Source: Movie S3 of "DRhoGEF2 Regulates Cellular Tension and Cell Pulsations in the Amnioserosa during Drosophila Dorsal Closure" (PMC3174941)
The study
The authors lower or raise the level of DRhoGEF2, an upstream regulator of Rho signalling, in Drosophila embryos. They film living embryos, track cell outlines and use laser ablation to test what DRhoGEF2 does in the amnioserosa, the single layer of polygonal cells that covers the dorsal side of the embryo until the lateral epidermis closes over it.

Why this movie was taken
It is the overexpression case, to be compared with matching movies of wild-type embryos and DRhoGEF2 maternal mutants. Genotype UbiCadh-GFP, c381Gal4/UAS-DRhoGEF2: the c381 driver expresses DRhoGEF2 in the whole amnioserosa from stage 12. The single grey channel is DE-cadherin-GFP, which marks cell outlines. One panel, confocal time-lapse, early dorsal closure; 75 frames, 30 s apart, 37 min in total, with a clock in minutes at top left. No scale bar is shown in the frames.

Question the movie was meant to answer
How do the shape and apical area of individual amnioserosa cells behave over time when DRhoGEF2 is overexpressed in them?

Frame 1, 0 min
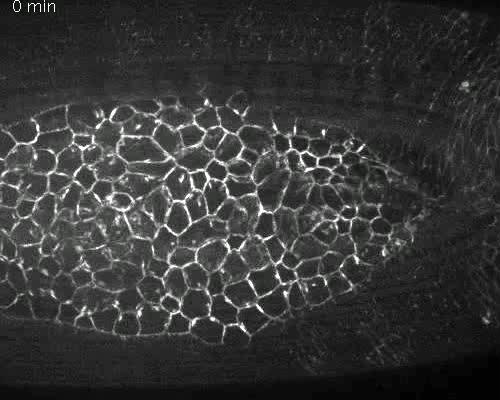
The amnioserosa still covers the open dorsal side of this embryo as a single polygonal sheet, tapering to a canthus at one end and flanked by lateral epidermis, whose cells are barely resolved here. DE-cadherin-GFP marks the adherens junctions that bind the cells and transmit tension between them. In wild-type embryos, medial apical actomyosin contracts in pulses, so cells shrink and re-expand over a few minutes; later a net loss of area helps draw the epidermis together. Rho, switched on by exchange factors such as DRhoGEF2, drives that contraction through Rho kinase and myosin II. Excess DRhoGEF2 could strengthen, prolong or desynchronise the pulses, and tracking outlines will show which.

At this moment the sheet is continuous but uneven: tightly constricted cells sit directly beside neighbours several times their area. Many junctions are fairly straight or gently curved, and some small cells have strong cadherin borders, probably because junctions are under tension or cadherin is concentrated on shortened contacts. Several broad cells have faint borders and a diffuse or punctate signal across their surface, which may be cadherin off the junctions or a surface curving through the focal plane. One frame cannot separate a passing contraction phase from a lasting size difference.

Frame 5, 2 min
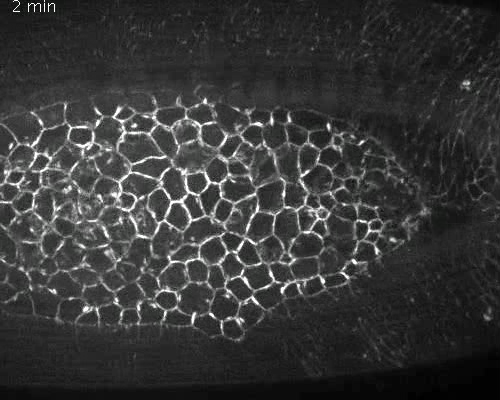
The amnioserosa cells are pulsing, and much of the size unevenness seen at the start is a passing phase: within two minutes some small cells open and some broad ones shrink. In the middle of the sheet, a tightly constricted cell widens steadily to about twice its apical area, while the large cell beside it shortens into a compact block. Close by, a broad, rounded cell contracts as its narrow neighbour swells. Probably medial actomyosin contracts in one cell and stretches a relaxing neighbour through their shared cadherin junctions, so the pair runs out of phase.

In this second pair the surface haze switches too: the contracting cell darkens and the expanding one becomes hazy. That favours a relaxed, bulging apical surface crossing the focal plane over permanently mislocalised cadherin.

The sheet stays continuous and its outline changes little, so area is mainly being exchanged between cells. Excess DRhoGEF2 has therefore not locked these cells in constriction, though whether their pulses are abnormally large or slow needs longer tracking.

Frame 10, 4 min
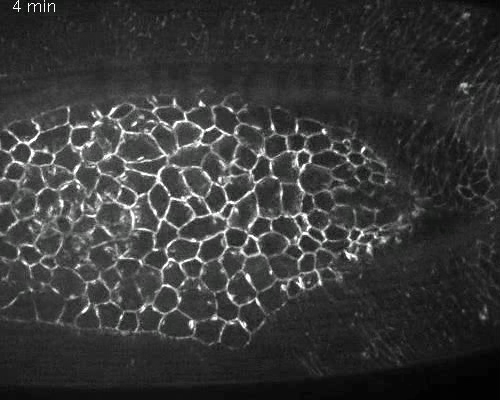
The amnioserosa cells keep pulsing, and individual contractions run fast and deep. Toward the canthus an oval cell holds its area for about a minute, then loses more than half of it over the next minute and a half, ending with thick cadherin borders, probably because the same junctional material is packed onto a shorter perimeter. A broad, hazy cell two positions farther into the sheet narrows to an angular cell about a third of its former area over the same interval.

Neighbours take up the slack: two side-by-side cells flatten while the pair sharing their border stretches toward them. This supports mechanical coupling through junctions, although active contraction and passive squeezing look alike without a myosin marker.

Haze usually fades in the cells that shrink, but it is not an exact readout of area, since one hazy cell clears while staying broad.

The sheet's outline hardly moves, so no clear net closure appears yet. Excess DRhoGEF2 permits strong constriction, but whether these tightly constricted cells reopen normally remains to be seen.

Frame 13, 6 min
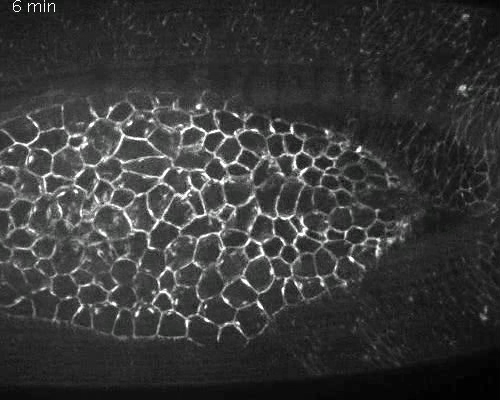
The amnioserosa cells show that strong constriction is reversible here: along the lower flank toward the canthus, several compact cells with thick cadherin borders re-expand over these two minutes. A side-by-side pair just inside that flank widens steadily while the broad cell next to them shrinks to a compact polygon, the out-of-phase exchange expected if one cell's contraction stretches its partners through shared junctions. A small, bright-bordered cell nearer the sheet's midline also opens, mostly in the last minute, as the large rounded cell beside it loses much of its area gradually.

Contraction speed therefore varies from cell to cell, slower here than the abrupt collapse seen earlier. Not every cell is cycling visibly: one narrow cell nearby stays tight throughout, either paused or squeezed by its neighbours.

The sheet's edges barely advance, so there is still no net closure. Excess DRhoGEF2 probably leaves the relaxation phase intact in many cells; whether it is delayed needs the wild-type comparison.

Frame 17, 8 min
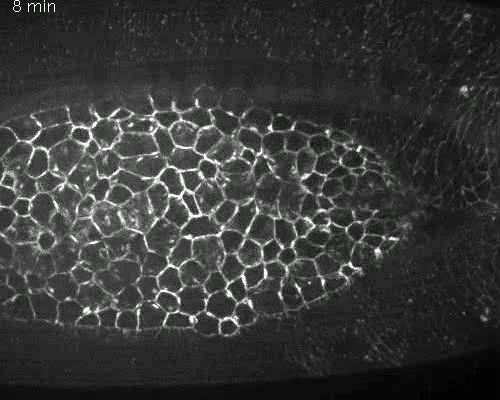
The amnioserosa cells keep pulsing, but here neighbours contract together. Just inside the lower flank, two adjoining broad cells shrink over the same interval to narrow, angular profiles with thick cadherin borders; the rounder one starts at once, loses nearly half its area within a minute and a half, then stays small, while its partner holds for about half a minute and shrinks to the end. The marginal cell beside them broadens at the same time, and a compact cell just deeper in the sheet swells and turns hazy. So out-of-phase exchange is not the only pattern: two neighbours can contract in step while surrounding cells yield, probably because actomyosin is active in both, although this marker does not show myosin.

Near the sheet's midline, a small cell reopens steadily to about twice its area, again showing that constriction is reversible, while a narrow cell close by stays tight.

A stretch of the lower margin draws slightly inward while another part moves outward, so this is probably local pulling rather than established closure.

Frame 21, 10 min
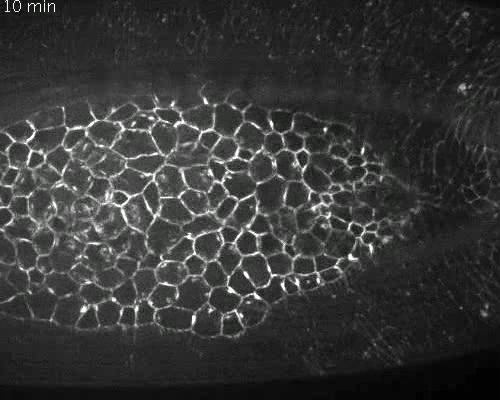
The amnioserosa cells keep pulsing, and even a slow, long constriction now proves reversible: near the midline a narrow, thick-bordered cell, which had been shrinking gradually for most of the movie so far, nearly doubles its area. The large hazy cell beside it holds for about a minute and then shrinks to roughly half, ending as a narrow profile. This is a clear reciprocal exchange, and it fits contraction in one cell pulling a relaxing partner open, though active contraction and passive squeezing still look alike.

Closer to the lower flank, two broad neighbours diverge. One holds its area for about half a minute and then contracts quickly, while its partner stays broad and turns hazy, so adjacency alone does not set phase.

The marginal cell that had broadened now shrinks along with its neighbours toward the canthus, while a compact cell just inside expands, mostly late. The margin draws inward there but stays put or bulges alongside, so net closure remains undemonstrated. Cells under excess DRhoGEF2 can constrict slowly as well as abruptly, but neither kind of constriction is permanent here.

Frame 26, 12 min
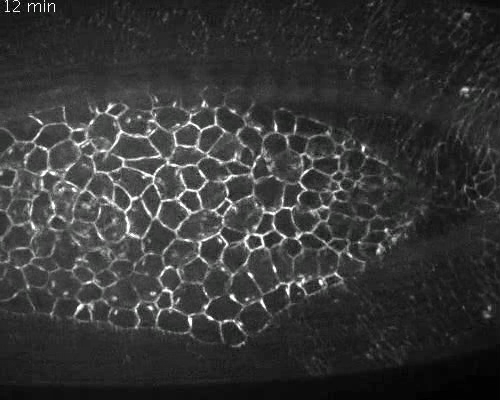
The amnioserosa cells keep trading area, and one contraction between the midline and the lower flank shows both its mechanical reach and its rhythm. A polygonal cell shrinks progressively to less than half its area, ending as a small pentagon rimmed by thick cadherin, while cells between it and the margin lengthen toward it. They are probably being pulled through shared junctions, although their own relaxation could contribute. The same cell was this small about seven minutes ago and has since opened fully, so it has now completed one contraction cycle and is ending the next contraction.

Nearer the midline, two adjoining hazy cells contract in close succession, one holding its area for about a minute first, as a flattened neighbour swells into a broad oval. Another hazy cell forms as a compact one expands beside a cell that dwindles to a sliver. Contracting cells clear and expanding ones cloud in several cases, strengthening the relaxed, bulging-surface reading.

The lower margin again draws inward in one stretch and bulges outward in another, so net closure is not evident. Excess DRhoGEF2 still permits large, repeated excursions in both directions.

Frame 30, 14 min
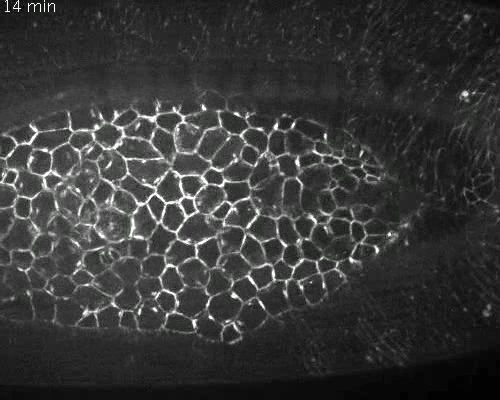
The amnioserosa cells show how quickly a deep contraction can reverse: the small, thick-bordered pentagon of the last note reopens steadily to about two and a half times its area in two minutes. The cells between it and the lower margin, drawn out toward it before, shorten into compact profiles. This strengthens the case for mechanical coupling, although they may also be contracting actively.

Near the midline, contraction is shared. A broad, hazy cell shrinks mostly within the first minute to a clear polygon and then holds, while two bordering cells tighten more gradually and thick cadherin outlines the cluster. On the upper side of the cluster, a hexagonal cell swells into a large hazy one as the cell beyond it flattens.

A large hazy oval clears while still broad and only then narrows. Haze may therefore fade as the apical surface flattens or tenses, before area falls, but this is a guess.

Marginal cells near the lower canthus reopen and the edge bulges outward there, so its earlier inward pull was not lasting closure. Excess DRhoGEF2 still leaves relaxation working.

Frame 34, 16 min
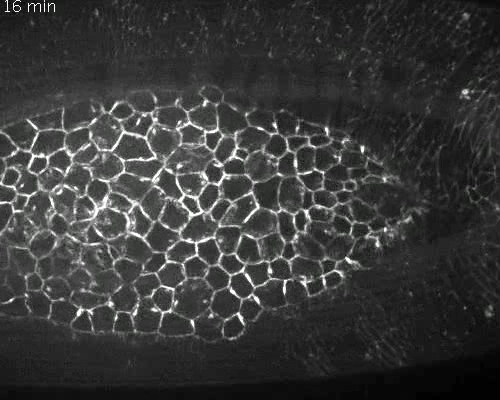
The amnioserosa cells again pool their contractions. Toward the upper flank, three adjoining cells shrink together, mostly in the first minute, and the middle one ends as a small, thick-bordered polygon. A narrow cell beside the group rounds up, and a flattened one nearer the midline swells into a broad, hazy cell. Tension is probably passing through shared cadherin junctions as medial actomyosin contracts across the trio, although neighbours' relaxation could contribute.

Near the midline toward the canthus, a large hazy cell clears within the first minute while still broad, and only then narrows, while a slender neighbour gradually widens and clouds. This repeats the earlier sequence and favours haze fading as a bulging apical surface flattens, before junctions move inward.

Along the upper margin, outer cells show more distinctly, which may be a focus change rather than expansion. Neither flank advances consistently, so excess DRhoGEF2 is still producing large area exchanges without evident net closure.

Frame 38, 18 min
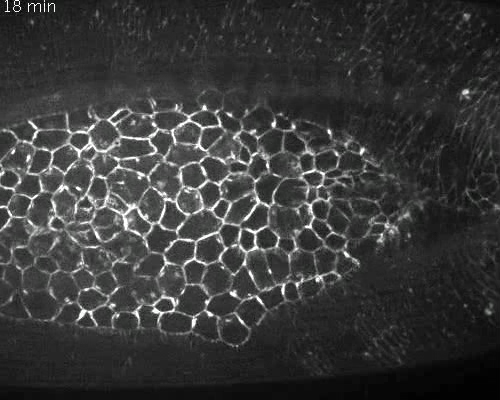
The amnioserosa cells pool a contraction halfway between the midline and the lower flank toward the canthus. Two neighbours shrink progressively into small, thick-bordered polygons while the broad cell above them loses much of its area. One of the pair is the pentagon of 12 minutes, contracting again about six and a half minutes after its last minimum, and the marginal-side cells that lengthened then lengthen toward it again. The pulse is thus repeating in the same cell, with the same neighbours yielding. Tension is probably reaching them through cadherin junctions, as it may the narrow cell on the canthus side that swells into a broad, hazy one, although their own relaxation could contribute.

Nearer the midline, a small, thick-bordered cell reopens steadily into a rounded one as the cell bordering it contracts and clears. Close to the upper flank, a round, hazy cell clears while shrinking, so haze need not disappear before area falls.

One lower marginal cell swells outward while some nearer the canthus flatten, and outer cells on the upper side fade, probably by leaving focus. Excess DRhoGEF2 still allows both deep contraction and reopening, without clear net closure.

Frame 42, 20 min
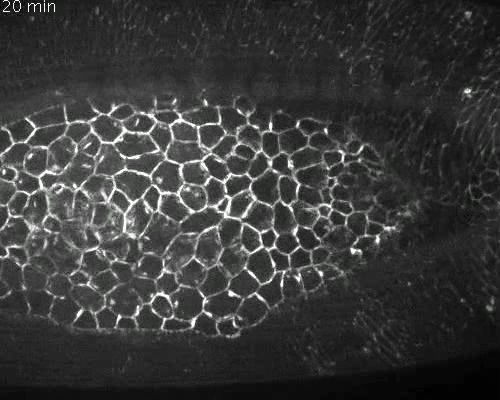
The amnioserosa cells again combine shared contraction with exchange. Between the midline and the canthus, a large rounded cell shrinks progressively to a narrow oval. The broad, hazy cell bordering it toward the lower flank holds its area for about half a minute, then narrows steadily to about half, clearing as it does so. Their neighbour farther from the canthus expands steadily, as expected if tension in the contracting pair pulls it open through shared junctions, although its own relaxation could contribute.

That expanding cell stays dark, so apical expansion need not bring haze, and a cell nearby turns hazy with only a modest gain in area. Haze follows area in many cells here, but loosely.

Of the cells drawn out near the lower margin in the last note, one shortens into a broad polygon while its neighbour contracts to a compact one. Reversal of stretch is therefore not uniform between neighbours.

The swollen marginal cell collapses to a small, thick-bordered profile and its bulge retracts. This local inward movement probably reflects that cell's pulse and is not evidence of sustained closure.

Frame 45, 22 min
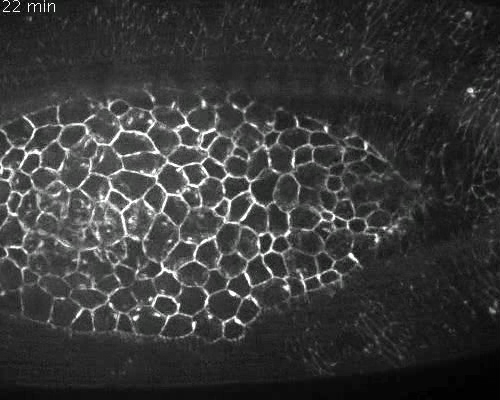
The amnioserosa cells reverse the contraction just described. The narrow oval between the midline and the canthus reopens, slowly at first, by nearly half its area into a broad, hazy polygon. Two cells bordering it toward the lower flank shrink and clear meanwhile, probably pulling it open through shared junctions, although relaxation within the oval could contribute.

A similar exchange occurs nearer the upper flank toward the canthus: a tightly constricted cell expands steadily to roughly twice its area while the broad neighbour on its canthus side narrows and a small cell on its upper side tightens. Another polygon near that flank contracts progressively to a small, thick-bordered profile.

At the lower margin, a broad cell becomes compact as its neighbour on the canthus side swells and fades. The edge indents locally there but edges outward elsewhere, so net closure remains unproven. The marginal cell that collapsed in the last note reaches its smallest size, holds it for about half a minute and begins to reopen. Cells at different points of the cycle therefore lie close together, even though all continue to contract and relax under excess DRhoGEF2.

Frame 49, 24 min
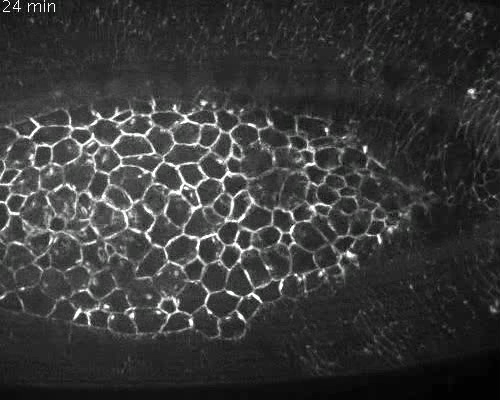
The amnioserosa cells pool another contraction. Between the midline and the lower flank, a large hazy oval shrinks and clears, mostly over the first minute, into an angular, thick-bordered cell. The broad, hazy cell next to it, toward the canthus, keeps its area longer and narrows mainly in the last minute. Two compact cells on their lower-flank side widen steadily, probably drawn open through shared cadherin junctions, though their own relaxation could contribute. One of them stays dark, so expansion again need not bring haze.

At the lower margin, a small cell constricts further into a bright-rimmed knot, while the marginal cell that had just bottomed out widens steadily to about one and a half times its area. Its contraction took about two minutes and its recovery is a little slower, an ordinary pulse for this tissue and no sign of a prolonged collapse.

Several cells along the upper flank flatten and that edge draws slightly inward, while the lower edge barely moves. This may be early closure or tissue tilting out of focus; it must persist to count. Excess DRhoGEF2 still permits deep, reversible excursions.

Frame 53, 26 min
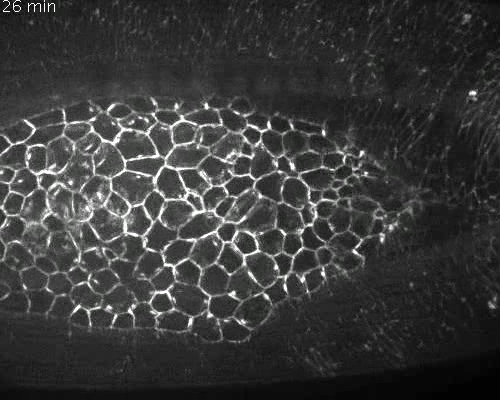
The amnioserosa cells pool another contraction. Between the midline and the upper flank toward the canthus, two very broad, hazy neighbours clear and shrink into well-outlined profiles while the hazy cell on their upper-flank side narrows too; one of the pair starts to shrink after about half a minute, and the other holds its area for about a minute longer. Around the trio, a compact cell on the canthus side lengthens, and the cell bordering the pair toward the midline stretches and turns hazy. Tension is probably passing through shared cadherin junctions as medial actomyosin contracts across the group, although the neighbours' own relaxation could contribute.

Farther toward the lower flank, one of two adjoining cells dwindles to a small polygon while its partner broadens, so neighbours can still move out of phase.

At the lower margin, the bright-rimmed knot partly reopens and a compact cell swells greatly, bulging the edge outward. Outer cells along the upper flank reappear and its inward shift is lost, so that was a fluctuation or focus change. Even with excess DRhoGEF2, reopening continues without sustained closure.

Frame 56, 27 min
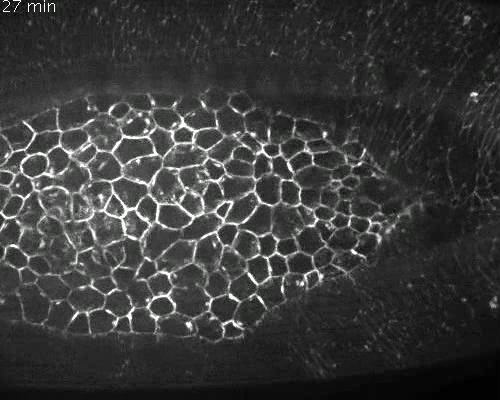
The amnioserosa cells pass area onward: the cell near the midline that stretched beside the last contracting group now contracts itself. It clears within about half a minute while still broad and then narrows, as its canthus-side neighbour swells and turns hazy. Stretch may have helped trigger this contraction, but one succession cannot show that.

Toward the upper flank, a rounded cell shrinks progressively to a thick-bordered polygon while the compressed cell beside it opens into an oval. Closer to the lower flank, a large cell becomes a compact, thick-bordered one, mainly after the first half minute. Near the midline, a tiny cell reopens as a neighbouring hazy oval clears and tightens, again showing coupled but reversible changes.

At the lower margin, the swollen cell shrinks while its outer neighbour collapses to a bright-rimmed profile. Some upper marginal cells broaden, so local retraction is not coordinated closure. Excess DRhoGEF2 still leaves both contraction and reopening active.

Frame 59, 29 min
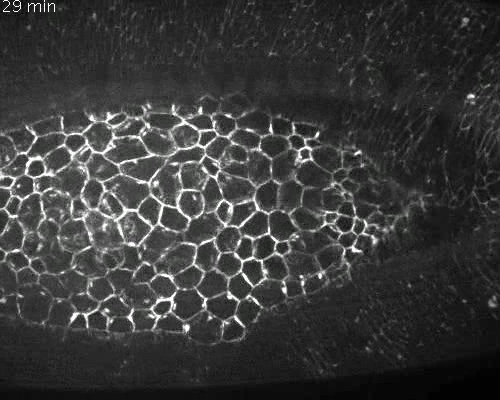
The amnioserosa cells again pass area both ways across single contractions. Between the midline and the lower flank, one broad cell narrows progressively as the compact cells on either side widen; one of them becomes round and hazy, the other stays dark. Just beyond the dark one, a small cell tightens further, so neighbours do not share a phase.

Nearer the upper flank, a hazy oval flattens to a strip while two cells above it swell and cloud. Tension probably stretches these partners through their cadherin junctions, although their own relaxation could contribute. Toward the canthus, one cell collapses to a thick-bordered knot while a compact cell next to it and two nearby cells open broadly.

At the lower margin, the recently collapsed outer cell partly reopens, and the edge does not advance. Outer cells along the upper flank flatten or fade and that edge shifts inward, as it did before reversing earlier, so a focus change or fluctuation remains as likely as closure. Excess DRhoGEF2 still permits prompt recovery after deep constriction.

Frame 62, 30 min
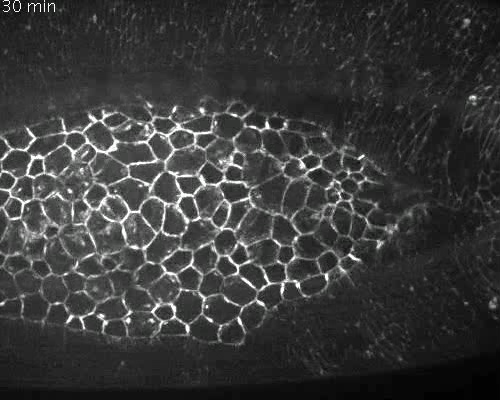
The amnioserosa cells reverse an exchange seen in the last note: the strip between the midline and the upper flank widens steadily into a broad oval, while the two swollen cells above it shrink. On its midline side, two large hazy cells and the rounded cell bordering them contract together. One clears within about half a minute and then flattens; the rounded one shrinks progressively to a compact, thick-bordered profile as its narrow canthus-side neighbour swells and clouds. Tension from this trio probably helps open both the strip and that neighbour through shared cadherin junctions, although their own relaxation could contribute.

Toward the canthus, the thick-bordered knot partly reopens while the broad cell beside it shrinks to a small polygon, so deep collapse again reverses quickly. Neither flank advances consistently, and some outer upper cells become distinct again, so the recent inward shift still does not count as closure. Excess DRhoGEF2 leaves these cells able to alternate between both states within a few minutes.

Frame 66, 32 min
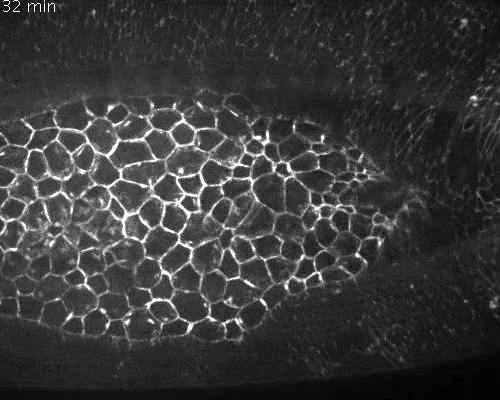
The amnioserosa cells pool a contraction between the midline and the upper flank, toward the canthus. A broad, hazy cell shrinks progressively to a clear polygon as the rounded cell above it tightens to a small, thick-bordered one, and a compact cell on its canthus side shrinks to a knot. Cells just beyond widen, probably pulled through shared cadherin junctions, although their own relaxation could contribute. Two very broad neighbours toward the midline keep their area, so contraction stays local.

Closer to the lower flank, a rounded cell dwindles steadily to a sliver while the cell bordering it swells and clouds. Nearby, a narrow cell and its hazy neighbour contract together, so both phase relationships coexist.

A marginal oval on the lower flank toward the canthus collapses to a small profile and the edge draws in slightly there. Outer cells along the upper flank, farther from the canthus, broaden or return to focus, so net closure remains unproven. Even late in the movie, excess DRhoGEF2 has not visibly stopped the pulsing.

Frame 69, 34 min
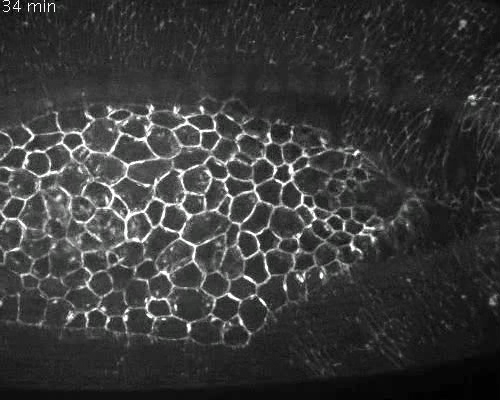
The amnioserosa cells bring contraction round to the two very broad neighbours that kept their area in the last note. The pair now shrinks together, steadily over the interval, to compact, well-outlined polygons about half their former area, and a broad cell toward the upper flank tightens progressively as well. This is the pair that contracted together at 26 minutes, so both cells have reopened and come round again about seven minutes later. Nearby, the small, thick-bordered cell left by the previous contraction reopens, and a polygon on the canthus side swells. Each cell probably runs its own contraction cycle, with tension and relaxation both opening its neighbours; a signal handed from the previous group is possible but not needed to explain the order.

On the pair's lower-flank side, two hazy cells clear as one narrows, while a rounded cell closer to the canthus and a pale one farther into the sheet expand into broad profiles.

The upper edge draws slightly inward as its cells flatten, but part of the lower edge bulges outward where a small marginal cell reopens. Such opposed shifts suggest fluctuation or tilt rather than closure. Cells overexpressing DRhoGEF2 still recover from deep constriction within a few minutes.

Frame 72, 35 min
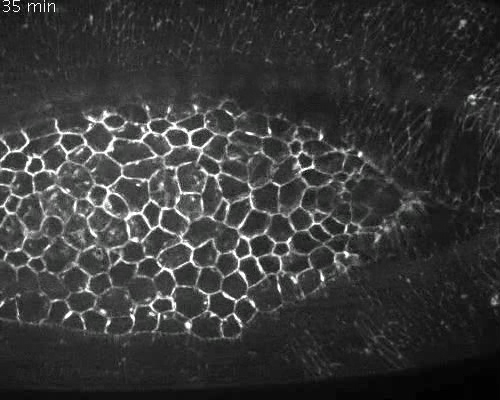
The amnioserosa cells pool a contraction halfway between the midline and the lower flank: two adjoining hazy cells shrink progressively into smaller, clearer polygons, while the sliver beside them toward the midline opens steadily into a rounded, hazy cell. The pair probably pulls that cell open through shared cadherin junctions, although its own relaxation could contribute.

Toward the canthus, two compact neighbours, probably the pair that contracted in the last note, widen again as two broad cells on their lower-flank side narrow. That would put their turnaround within about two minutes.

Near the upper flank, a large hazy cell clears within half a minute while still broad and then narrows; another shrinks steadily beside two tightening, thick-bordered neighbours.

Both edges shift slightly inward in places as some lower marginal cells shrink, but outer upper cells also fade, and similar shifts have reversed before. Excess DRhoGEF2 still sustains area exchange in both directions, without demonstrated net closure.

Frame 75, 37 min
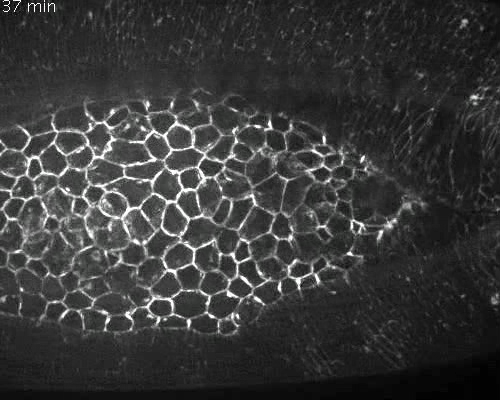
The amnioserosa cells end the movie still pulsing. Midway along the visible sheet, near the midline, a broad, hazy cell clears and shrinks with two neighbours on its canthus side. One of these tightens progressively to a small, thick-bordered polygon, while the slender cell beyond widens steadily into an oval. The oval is probably pulled open through shared cadherin junctions, although its own relaxation could contribute.

Toward the canthus, the pair that began reopening in the last note expands further and stays largely dark, while a polygon bordering it narrows to a compact profile. Near the upper flank, a tiny cell reopens mainly in the middle of the interval.

Marginal cells near the canthus on the lower flank become compact, bright-rimmed profiles, yet outer upper cells broaden or return to focus, again undoing the apparent inward shift. Over 37 minutes, cells overexpressing DRhoGEF2 run through repeated cycles of about six and a half minutes, typically losing about 40% of their apical area at each contraction and regaining it. Mean area in cells followed throughout ends where it began, so the pulses have not been converted into net constriction.

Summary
Amnioserosa cells are joined by DE-cadherin junctions. Medial actomyosin, activated by Rho, probably shrinks their apical surfaces in pulses, although myosin was not imaged here. Cells overexpressing DRhoGEF2 pulsed throughout, each running a repeating cycle: contraction for about 3 min, re-expansion for about 3.5 min, and a new minimum about every 6.5 min. One pentagon between midline and lower flank was tight at about 5, 12, 18, 24, 29 and 36 min and reopened between. Deep contractions ended with brighter, thicker cadherin borders and reversed. Some neighbours exchanged area (10, 30 min) and some contracted together (8, 16, 26, 34 min); overall, neighbours were as often in phase as out of phase. Widening cells were probably pulled through junctions, though their own relaxation may have helped. Inward shifts of the flanks were local and reversed. At 37 min the sheet was continuous and still unevenly sized. Cells followed throughout kept their mean area, so there was no sustained closure.

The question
Apical area swings between broad, rounded shapes and compact, thick-bordered polygons or slivers. A typical contraction removes about 40% of the area, and over the movie a typical cell varies about 1.8-fold, some more than 2.5-fold. Most stay small for only about two minutes at a time, so strong constriction is reversible. Cells in the matching wild-type movie, measured the same way, lose about 30% per contraction, pulse about every 5.5 min and take about half a minute less to contract. Excess DRhoGEF2 is therefore associated with deeper and perhaps slightly slower pulses; wild-type periods of 1.5–6 min are known from other work (PMC4656187). This is one embryo per genotype, without a scale bar, so absolute cell sizes cannot be compared and the timing difference is tentative.

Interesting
First, bigger pulses bring no net constriction. Cells followed throughout ended with a median of 1.03 times their starting area, against 0.78 in the wild-type movie. Excess Rho activity might strengthen contraction without the step that holds the gain, or this embryo might be at an earlier stage. I am confident of the flat area, less so of the cause; more staged embryos, with myosin imaged throughout closure, would test it.

Second, adjoining cells often contract as groups, but no more often than chance: 46% of contracting moments had two or more contracting neighbours, the same as when each cell's trace was shifted in time, and no lag suggests contraction passing between neighbours. Some pairs still keep their relation through repeated cycles: the pentagon alternates with its marginal-side neighbour, which pulses in step with the next cell along. Local mechanical coupling could do this. Confidence is moderate; ablating one partner would test it.

Third, haze follows area. In about four cells in five the surface signal rises as the apex widens and falls as it shrinks, usually without a lead, although some cells clear while still broad (14, 16 min). Haze is also stronger away from the canthus. A bulging apex flattening under tension would explain it, as might cadherin in vesicles. Confidence is moderate; fast z-stacks with membrane and endosome markers would distinguish these.

